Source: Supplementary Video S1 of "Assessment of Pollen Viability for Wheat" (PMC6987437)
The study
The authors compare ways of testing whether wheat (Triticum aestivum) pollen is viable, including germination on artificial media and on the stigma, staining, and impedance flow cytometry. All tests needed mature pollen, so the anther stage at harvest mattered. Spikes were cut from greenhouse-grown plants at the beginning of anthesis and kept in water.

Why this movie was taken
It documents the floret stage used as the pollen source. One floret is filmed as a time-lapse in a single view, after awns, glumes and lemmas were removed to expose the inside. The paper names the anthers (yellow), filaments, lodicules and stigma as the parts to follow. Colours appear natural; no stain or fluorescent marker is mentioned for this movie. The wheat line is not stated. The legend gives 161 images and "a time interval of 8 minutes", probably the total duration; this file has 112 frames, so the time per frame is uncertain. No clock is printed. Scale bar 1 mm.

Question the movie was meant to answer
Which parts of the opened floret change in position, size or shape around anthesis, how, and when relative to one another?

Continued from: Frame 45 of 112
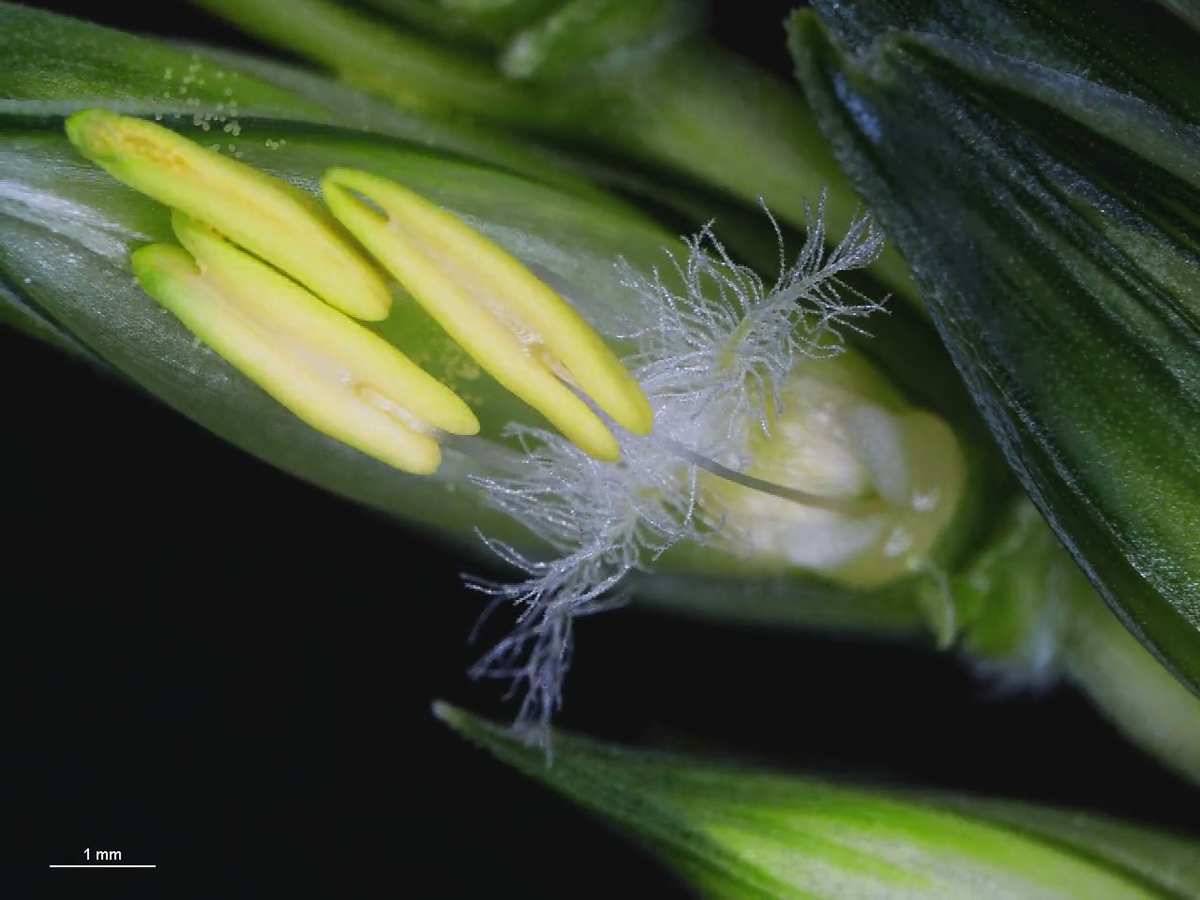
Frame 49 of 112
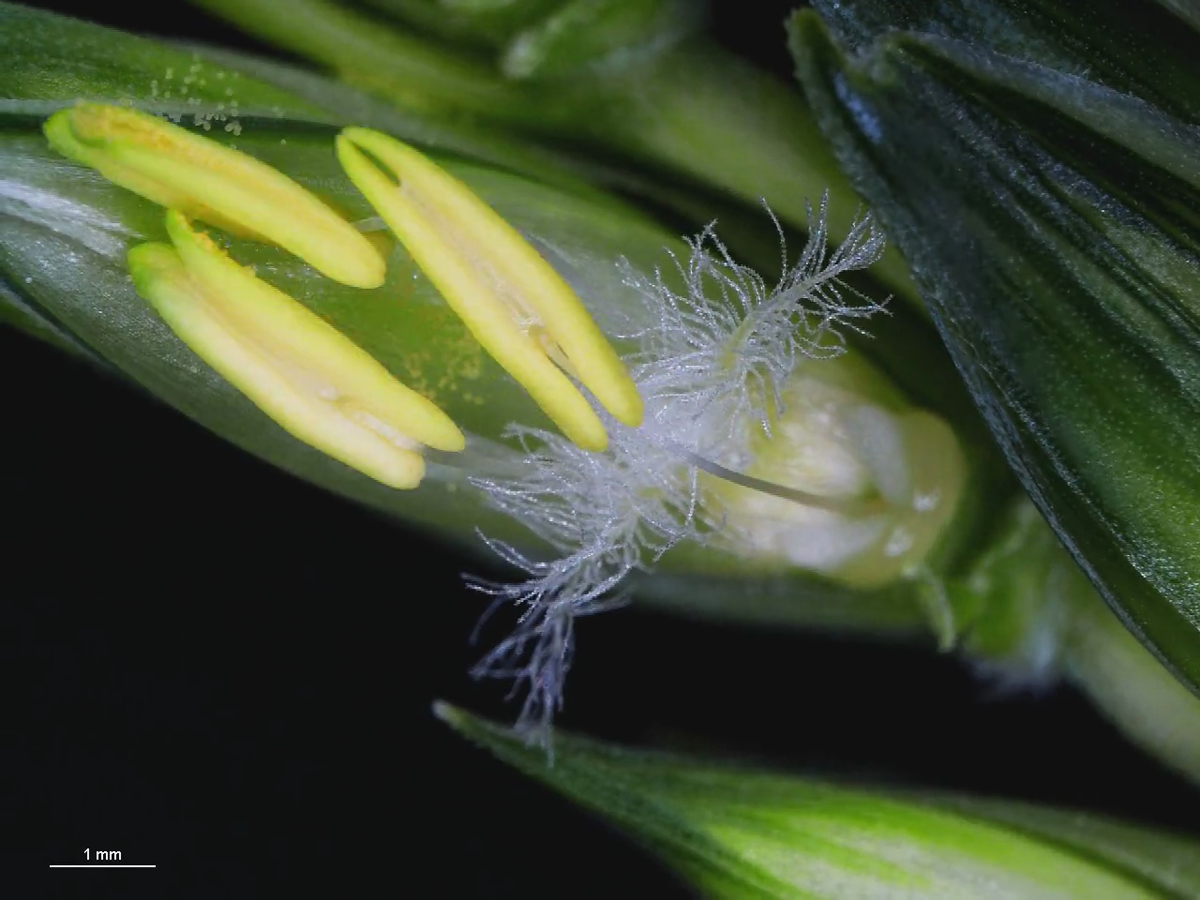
The stamens keep spreading apart, and pivoting and rolling on thin filament attachments now outweigh filament growth. The front anther's tip swings another 0.4 mm or so while its base gains only about 0.15 mm. The lower rear anther turns the opposite way: its base shifts about 0.2 mm as its tip stays almost still, so its filament is adding little length. The upper rear anther's base slides clear by about 0.3 mm, exposing a pale strand, probably its filament, that passes behind the front anther.

In the last step the upper rear anther rolls again, bringing its other lobe into view. Such uneven jumps fit sudden release from contact or asymmetric wall drying.

Separation uncovers a pollen-lined apical edge on the lower rear anther and more of the old palea deposit, so neither shows fresh shedding. Green tissue seems to show through the front anther's slot, favouring a gap between lobes over the stomium considered earlier. Stigmas and lodicules hold steady.

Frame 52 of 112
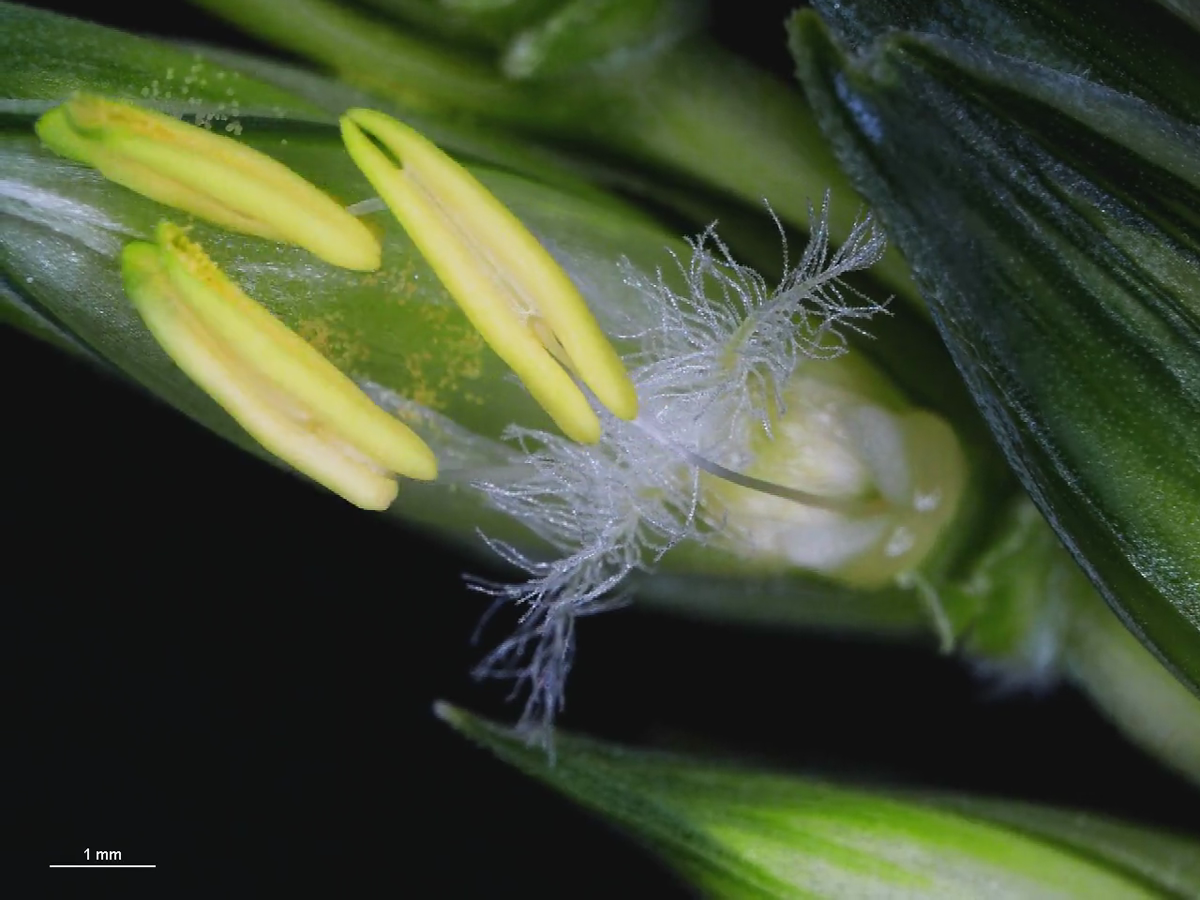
The lower rear anther is now making the largest movement, pivoting on its filament rather than being pushed farther up the palea. Its base swings about 0.3–0.4 mm toward the palea margin, mostly around the middle of the interval, while its tip shifts only about 0.1 mm. The anther also rolls, hiding part of the pale groove between its lobes and exposing more of the upper lobe's apical slit. That slit now looks broader and more hollowed, with grains heaped along it. Wall drying is probably drawing the stomium farther open, though the roll exaggerates the change.

The palea pollen revealed behind this anther is probably the older deposit, since it appears as the anther withdraws; no new shedding is clear. The other two anthers advance or turn only about 0.1–0.2 mm, so filament growth seems slow. Green tissue still shows through the front anther's widening slot, again favouring lobes spreading or turning over dehiscence. The stigmas and lodicules show no clear change.

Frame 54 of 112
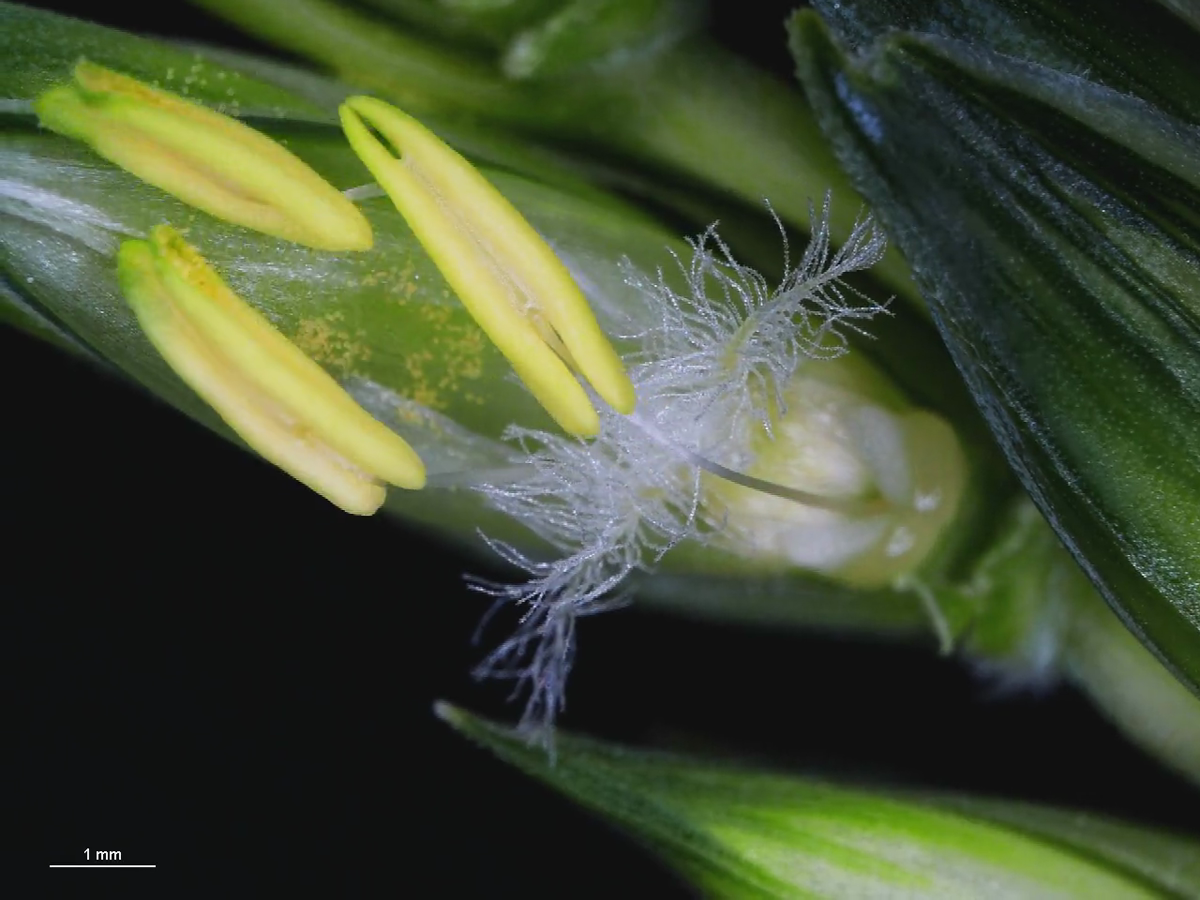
The upper rear anther now makes the main movement, swinging sideways and rolling on its filament rather than being pushed farther along the palea. It shifts about 0.2–0.3 mm toward the palea margin over both frame steps, slightly more at its tip, and its visible filament swings with it. The roll brings the groove between its lobes further into view and separates the two lobe tips. Slight filament bending or uneven drying of the anther wall could drive this, but the frames cannot distinguish them.

The lower rear anther's pivot has slowed: its base moves only about 0.1–0.15 mm while its tip barely shifts. Its apical slit remains packed with grains, and slightly darker gaps among them hint at further gaping.

No new shedding is clear. The upper anther now covers some grains beyond its tip while uncovering older palea pollen behind it. The front anther advances only about 0.1 mm, so filament growth remains slow; stigmas and lodicules hold steady.

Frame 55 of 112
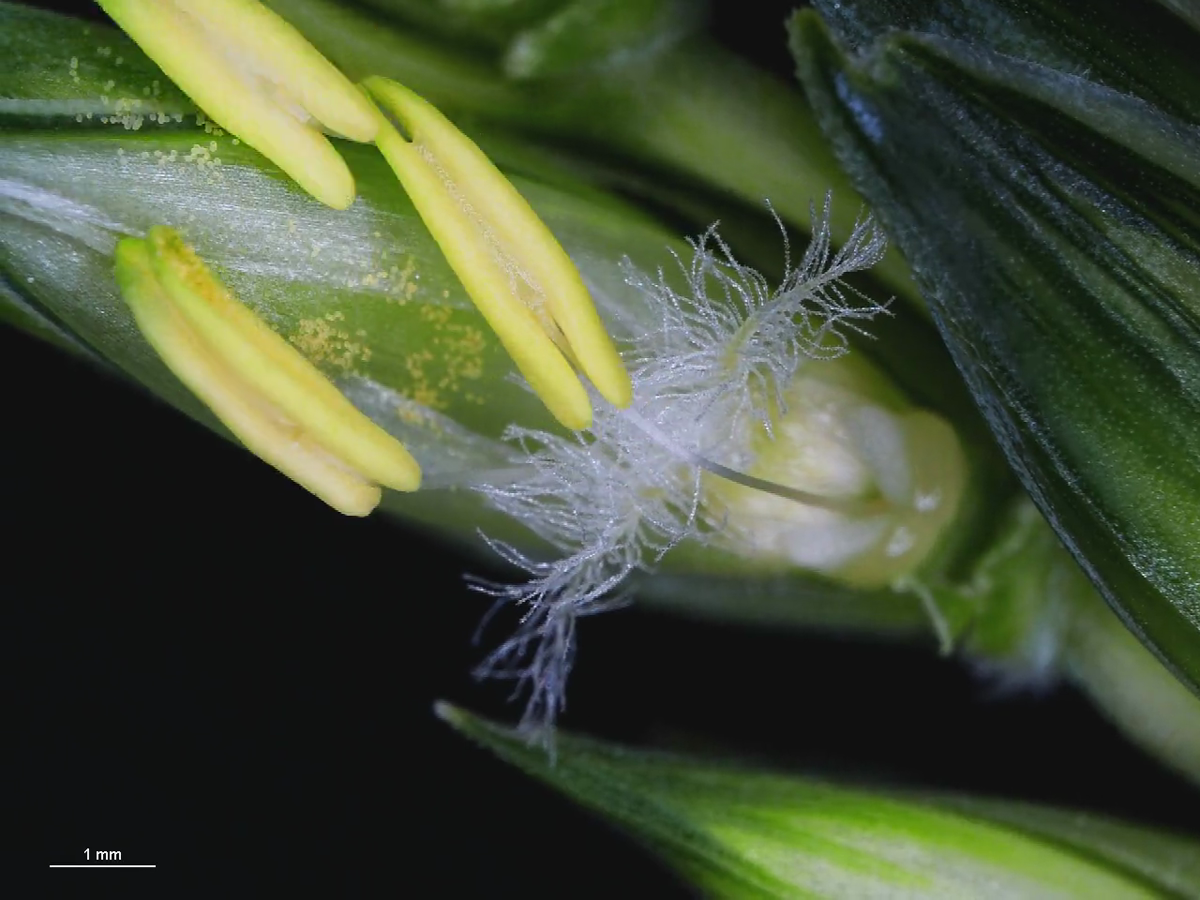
The upper rear anther has abruptly swung outward over the palea margin, pivoting and rolling on its flexible filament. In one frame step it turns by roughly 20°: its tip leaves the view, having travelled probably more than 1 mm, while its base shifts about 0.5 mm and both lobes turn into view. The lower rear anther hardly moves, so a shared growth burst or a long recording gap is unlikely. Slow filament growth had probably left the anther poorly supported until it slipped or toppled.

Its basal lobe now meets the tip of the front anther, whose tip shifts about 0.2 mm while its base moves much less, perhaps nudged by this contact.

The swing exposes dozens of pale grains where the anther had lain. They confirm substantial shedding, but may have fallen earlier beneath it or been shaken loose now. The older palea deposit looks crisper through sharper focus, not clear new shedding. The stigmas and lodicules hold steady.

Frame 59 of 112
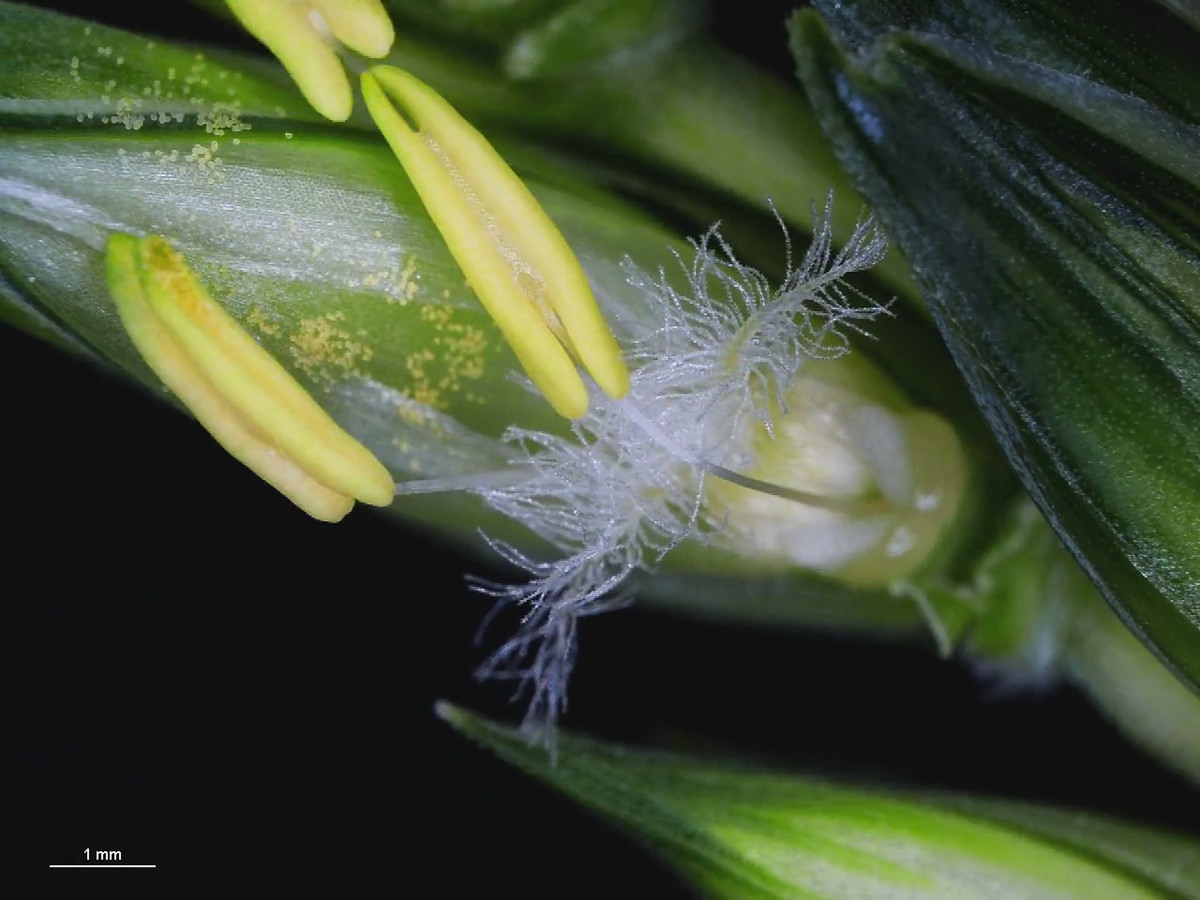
The upper rear anther is still swinging outward over the palea margin, following last interval's topple. Its base travels about 0.8 mm: most of that in the first step, then almost nothing, then another 0.2 mm or so at the end. This looks more like settling and slipping on a flexible filament than steady growth. As it goes, its basal lobes clear the front anther's tip, which shifts only about 0.1 mm in all, so any earlier push from that contact was slight.

The lower rear anther moves more gradually. Its base shifts about 0.3 mm away from the stigma and its tip about 0.1 mm, while a roll hides much of the paler lobe and its filament comes clearly into view. Slow elongation and filament bending probably both contribute. Its apical slit looks more hollowed, consistent with wall drying, though the roll exaggerates this.

Pollen appearing behind both rear anthers is probably older deposit being uncovered; the exposed palea clusters are unchanged, so shedding remains paused. The stigmas and lodicules hold steady.

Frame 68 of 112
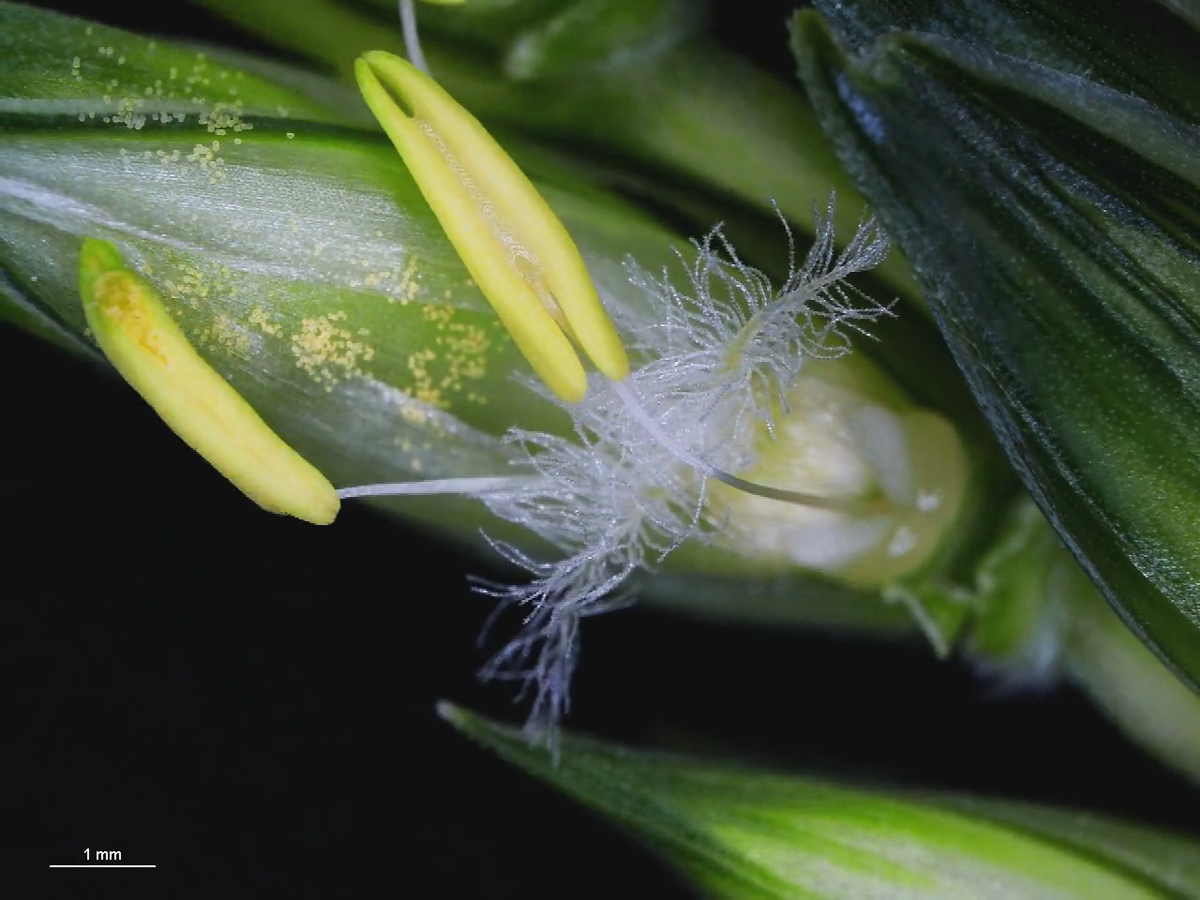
The two rear stamens are still being carried outward on long, flexible filaments, in slow drift broken by sudden shifts. The upper anther's basal lobes move more than 1 mm past the palea margin, with the largest jump mid-interval. Little more than its filament then remains in view, so its later shedding cannot be followed.

The lower rear anther's base creeps about 0.25 mm, then shifts a similar distance in the final step as the anther rolls, hiding its second lobe and turning its apical slit toward view. About 0.5 mm more filament is exposed, consistent with continued elongation plus slipping or straightening. The slit gapes near the tip and narrows toward the base, still lined with grains, so opening is probably incomplete and much pollen may remain.

Grains appearing behind it were probably uncovered; the older clusters are unchanged. The front anther advances only about 0.15 mm at both ends, without clear dehiscence. Stigmas and lodicules hold steady.

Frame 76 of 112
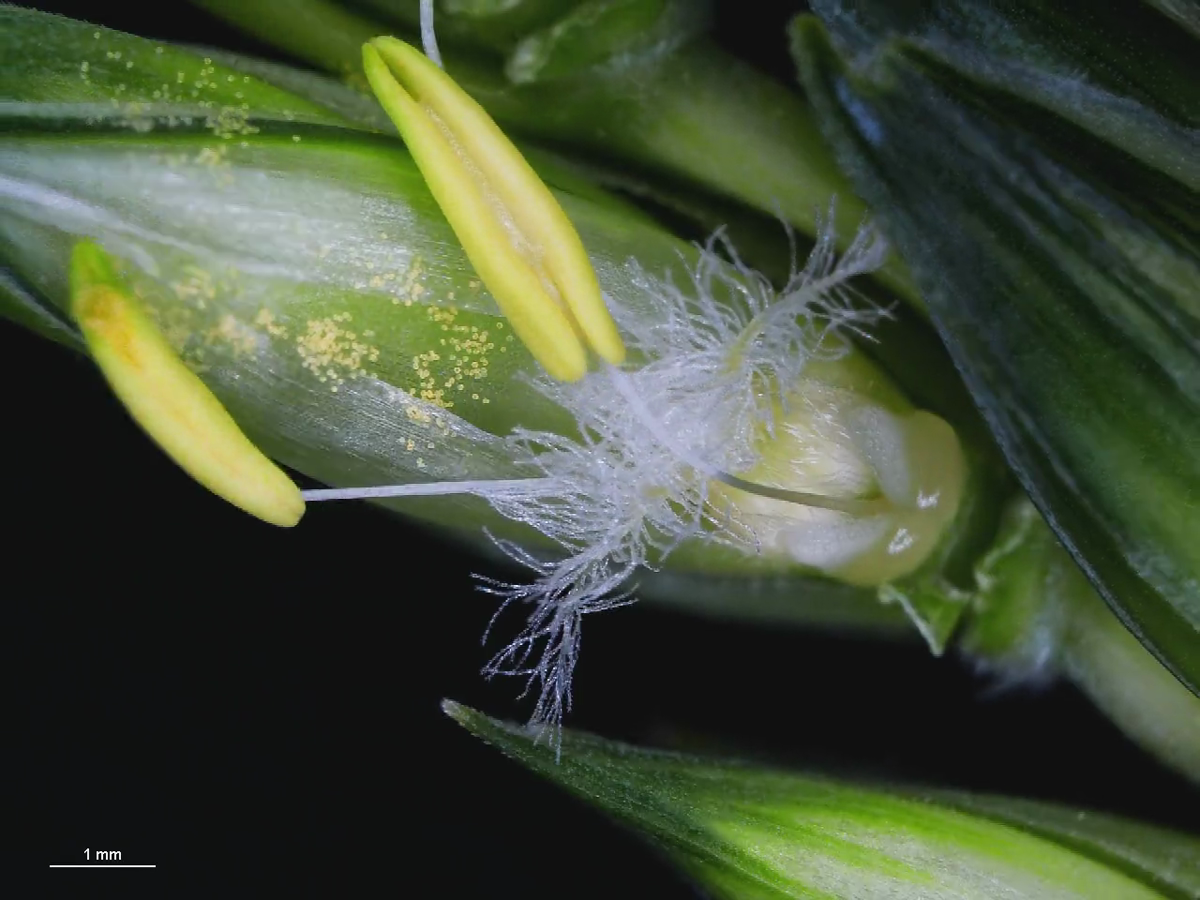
The remaining rear stamen is settling outward by slow creep, without the sudden slips seen before. Its anther base moves about 0.3 mm farther from the stigmas at a fairly even pace while its tip shifts only about 0.1 mm, so the anther is also turning slightly. More of the filament is exposed and it looks straighter, probably through residual cell elongation plus straightening of an existing bend.

The front anther's base and tip each advance only about 0.15–0.2 mm, so its filament is still adding little. The slot between its lobes narrows slightly, and no pollen appears there. A drying stomium would be expected to widen, so this supports a gap between lobes seen at a changing angle, and the anther remains without clear dehiscence.

The pollen clusters on the palea keep their arrangement, so there is no sign of a new burst. The lower anther's slit is still lined with grains, but late defocus at its tip prevents judging further opening. The upper anther stays out of view. The stigmas remain spread, and the lodicules show no clear shrinkage.

